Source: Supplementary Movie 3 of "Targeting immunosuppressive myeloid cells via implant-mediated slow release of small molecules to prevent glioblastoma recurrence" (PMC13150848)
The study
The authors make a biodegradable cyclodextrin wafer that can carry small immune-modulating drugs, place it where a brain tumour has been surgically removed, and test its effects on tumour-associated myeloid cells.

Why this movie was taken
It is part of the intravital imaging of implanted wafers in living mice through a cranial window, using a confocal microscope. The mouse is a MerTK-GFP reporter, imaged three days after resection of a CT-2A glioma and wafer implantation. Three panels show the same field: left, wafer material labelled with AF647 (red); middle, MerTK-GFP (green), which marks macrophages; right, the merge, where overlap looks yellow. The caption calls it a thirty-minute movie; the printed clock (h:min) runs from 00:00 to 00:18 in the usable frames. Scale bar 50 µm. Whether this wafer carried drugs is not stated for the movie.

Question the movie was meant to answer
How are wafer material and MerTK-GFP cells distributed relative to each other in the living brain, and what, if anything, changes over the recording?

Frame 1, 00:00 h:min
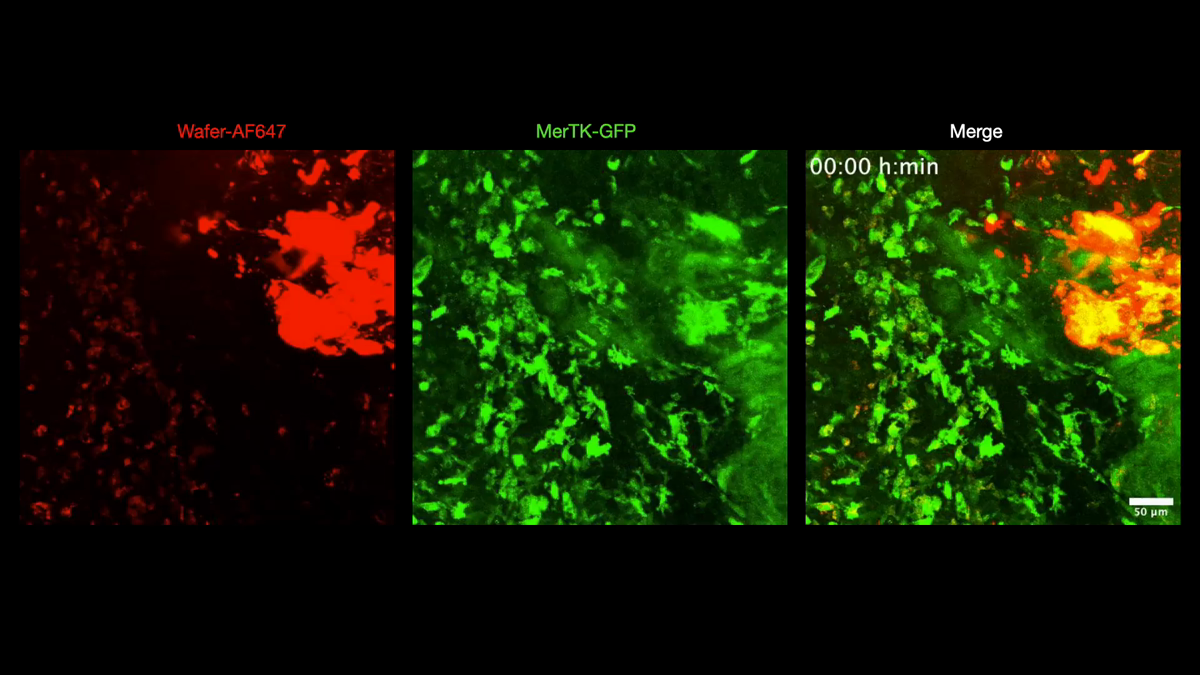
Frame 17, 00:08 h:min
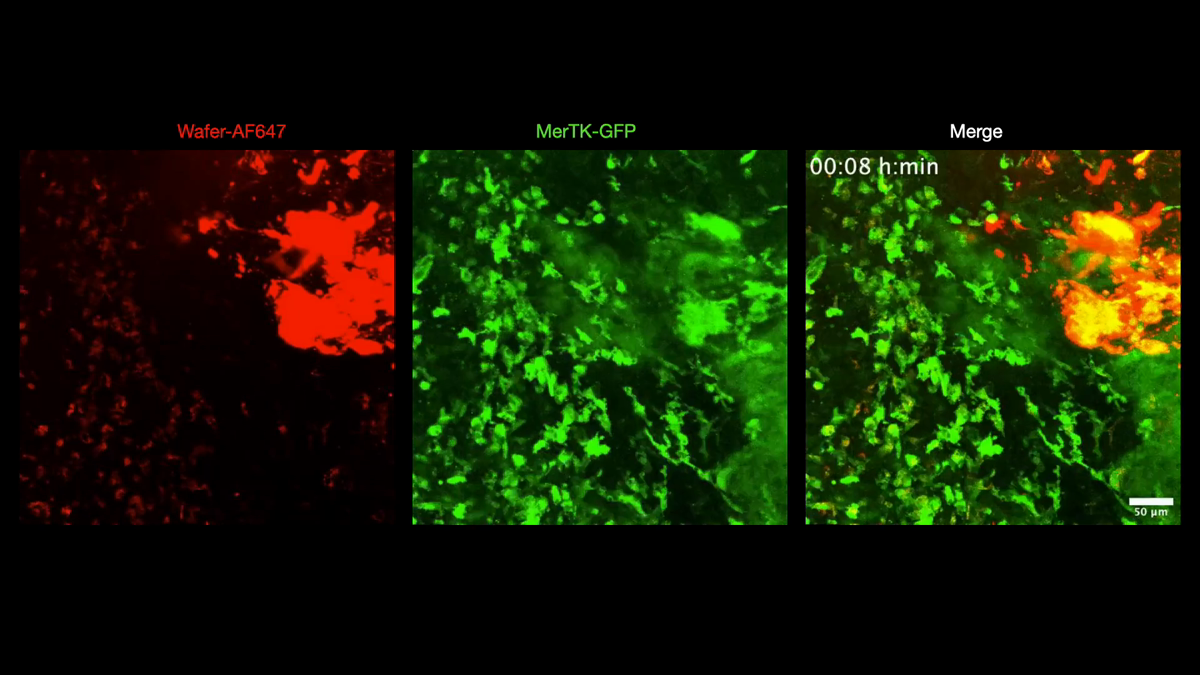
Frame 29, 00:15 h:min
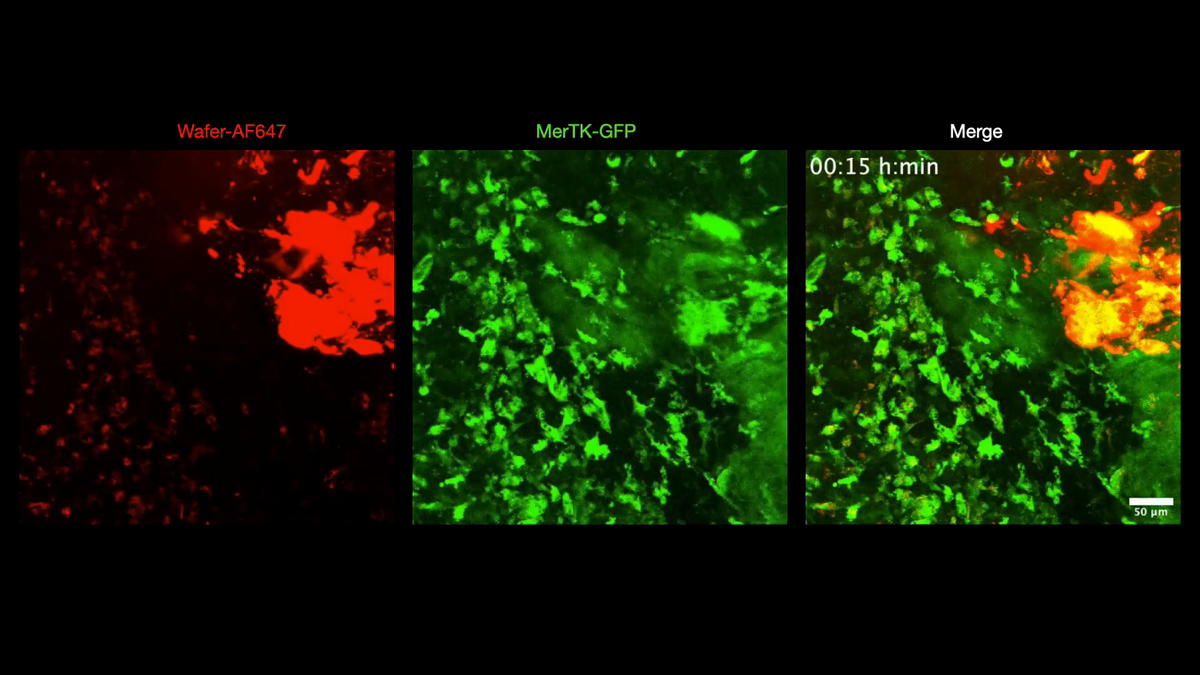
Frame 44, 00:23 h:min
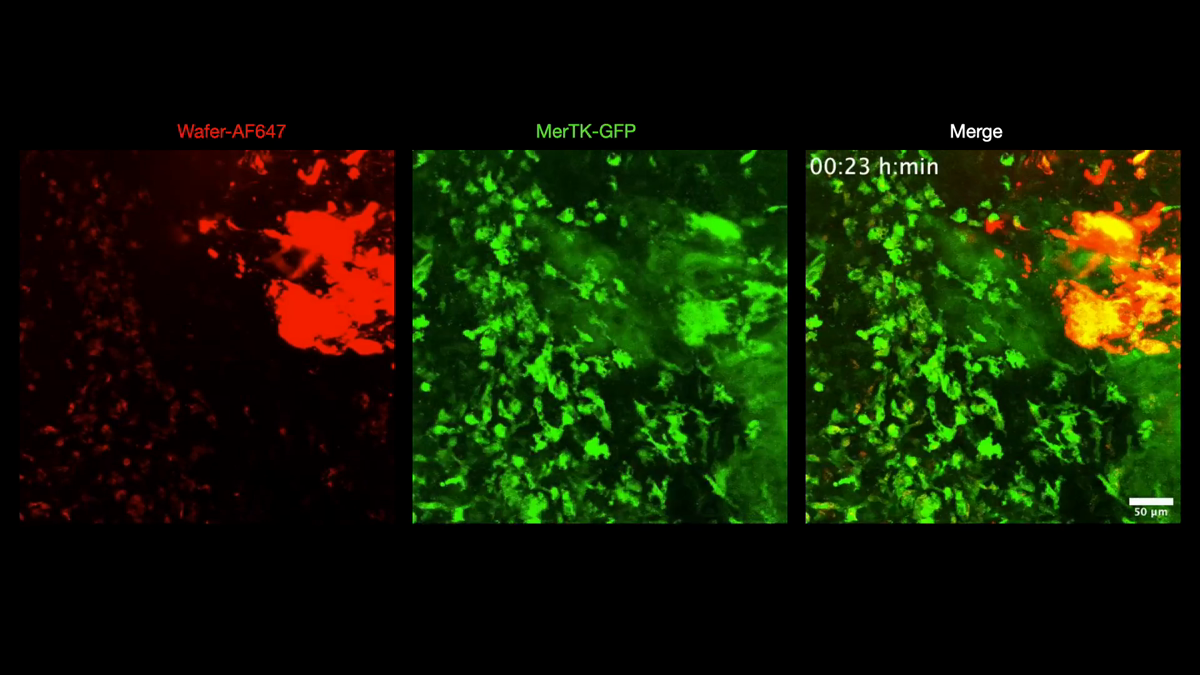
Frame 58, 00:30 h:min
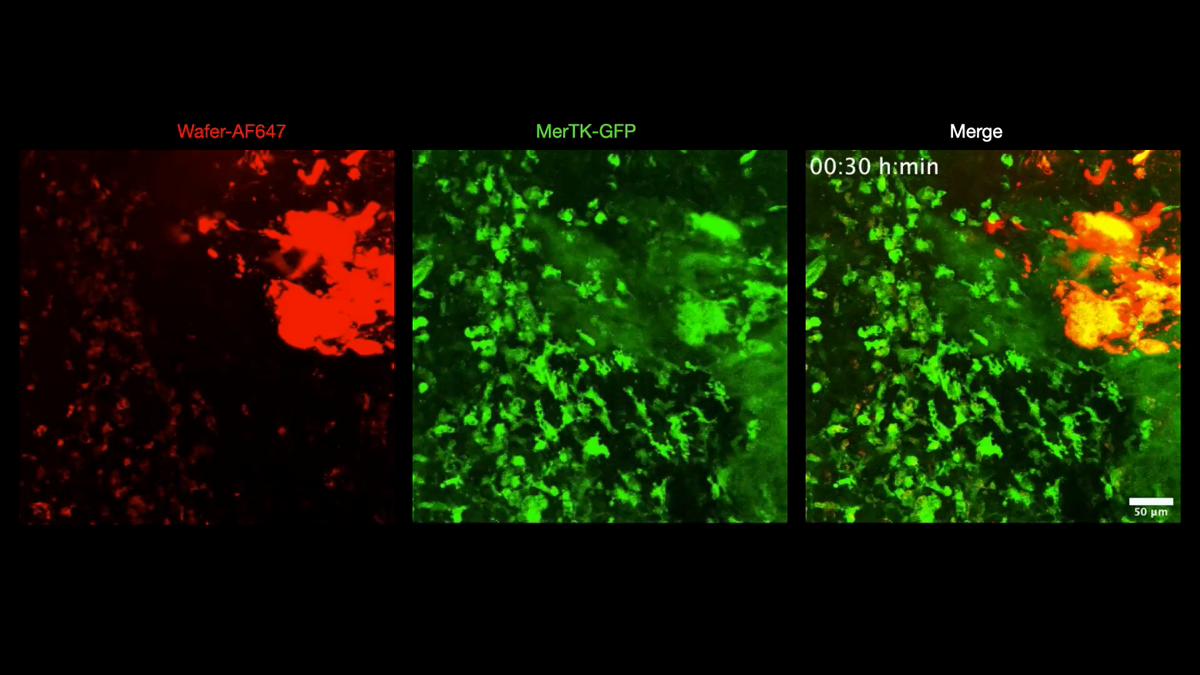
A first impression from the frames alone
A GFP-dim body moves wafer label about 25 µm away from the deposit. Seen: in the dark space a label-bearing body with little MerTK-GFP elongates, shortens and ends about 25 µm farther from the deposit, while neighbouring label stays still, so whole-field drift does not explain it. Other cell-sized labelled bodies in the lower crowd are also GFP-poor. Inference: a second, MerTK-low carrier (for example a neutrophil, a newly arrived monocyte or a surviving tumour cell) may handle wafer material and move faster than the MerTK-GFP cells. One object cannot establish a direction of transport.

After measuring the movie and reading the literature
One dim cell shifts wafer material locally
In one half-hour recording of one mouse, a single speck of wafer material moves about 25 micrometres together with faint green signal, most simply a dim macrophage or its arm, but the cell type cannot be told and the other specks show no outward trend.

Three days after surgery, macrophages crowd the margin of a dissolving wafer and many contain its red label. The first reader picked out one red body in the dark gap, poor in MerTK-GFP, that ended about 25 µm farther from the deposit, and proposed a second, MerTK-low carrier that may move faster.

The tests that would name the carrier, a lineage marker and a z-stack, cannot be run on this file. A test of whether GFP-poor bodies are faster was run twice and disagreed: linked tracks put them slower (median 0.8 against 2.3 µm), seeded tracks faster (9.7 against 4.1 µm, 11 and 140 seeds). The first loses stretching bodies; the second counts the mover twice and may hop. That question stays open.

What is seen is 1 body in 1 movie of 1 mouse. The file repeats one half-hour sequence, so the loops are not replicates. The label moves 25.3 µm net while the field shifts at most 0.4 px and three labelled neighbours move 3 to 5 µm. It stretches, its bright end fixed, then withdraws its rear and slides at just under 2 µm/min, as a crawling cell or cargo in a process might.

The body is dim in GFP but not dark. GFP under the label exceeds its ring at 19 of 19 time points; it falls where the label has left and rises where it arrives. A GFP ridge also persists where red is at background, so it is not bleed-through. A dim macrophage or process is my preferred reading, at about one half. Against it: 28% of dim pixels in the gap brightened as much as the ridge; the true timing beat 18 shifted ones only narrowly; and step changes did not covary (rho 0.20). A MerTK-low monocyte would look the same.

Around it, label goes with GFP: 9.8% of 164 red blobs are GFP-poor, against 42% for shifted positions. There is no outward trend (18 outward and 24 inward of 121; 19 and 21 of 151). Seven of 151 seeded tracks reached 20 µm, two being this body, so its distance is not proven unusual.

The paper describes macrophage uptake, and Fig. 3c already plots faint label in Ly6G and CT2A cells; I found no account of moving label. The nearest paper opened, PMC6993231, shows particle-bearing monocytes migrating in glioma. What remains new is one example with implant-derived material, cell type and cause of movement untested.

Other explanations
1) A MerTK-low carrier such as a new monocyte, neutrophil or tumour cell: about 0.3. FOR: GFP only about 25-30 units above background, bright cells about 175 above; Fig. 3c plots faint wafer signal in Ly6G and CT2A rows. AGAINST: GFP is not absent. A MerTK-low monocyte would look the same as a dim macrophage. Under 2 µm/min is slow for a neutrophil (established knowledge), a weak argument.
2) Depth change of a tilted labelled process: about 0.1. FOR: one 2D view, nearby processes change. AGAINST: stable deposit and neighbours.
3) Acellular fragment pushed by cells: about 0.1. FOR: wafer fluoresces in green too (Fig. S11 legend), which would also make green travel with red. AGAINST: ordered stretching and rounding; ridge outside the red; GFP excess rises (14.5 to 21) while the red falls (maximum 120 to 82).
4) Field drift, splice or loop artefact: not supported within the first loop.

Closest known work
Nearest: PMC6993231 (opened): glioma under a cranial window, Cx3cr1-GFP mice, fluorescent iron oxide particles in TAM processes and a monocyte migrating with its particles. Same: label-bearing myeloid cells that move. Differs: intravenous particles, not an implant. Left as new: one example with implant-derived cyclodextrin, cell type unknown.
PMC13150848 (source, opened): uptake and cell types, no movement described in what I read.
PMC4711745 (opened): TAMs as a nanoparticle depot; neutrophils took up no significant amount there. Different material and tumour.
PMC9798303 (opened): TAM migration speed in glioma, no implant label.
PMC4489184 (opened): Csf1r-EGFP cells near corneal hydrogels for 30 min, limited migration with blank gels; no label tracking in the passages read.
PMC13649320 (opened): particle exit after device degradation; no single-cell imaging in the passages read.

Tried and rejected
Outward transport, not found: 121 linked tracks gave 18 outward and 24 inward (>2 µm), median -0.6 µm; 151 seeded tracks gave 19 outward and 21 inward (>=5 µm).
Faster GFP-low class, undecided because the two trackers disagree. Linked: GFP<55 median 0.8 µm against 2.3 µm, but that tracker fails its positive control, catching only 6.4 of the mover's 25 µm. Seeded: GFP<55 median 9.7 µm (11 seeds, at least two of them the mover) against 4.1 µm (140), with 5 of 11 against 38 of 140 moving >=10 µm. The seeded tracker catches the mover but can hop between crowded blobs. My earlier statement that GFP-poor material is mostly stationary rests on the linked tracks alone.
Rarity: 7 of 151 seeded tracks moved >=20 µm; two are the mover, the others were not checked by eye, so 25 µm cannot be called unique.
Rho 0.96 between label position and GFP box not used: both drift upward.
Red in the lower-left fell from about 20 to 16 while green held; it does not explain displacement.
A check failed and was rerun as a check.

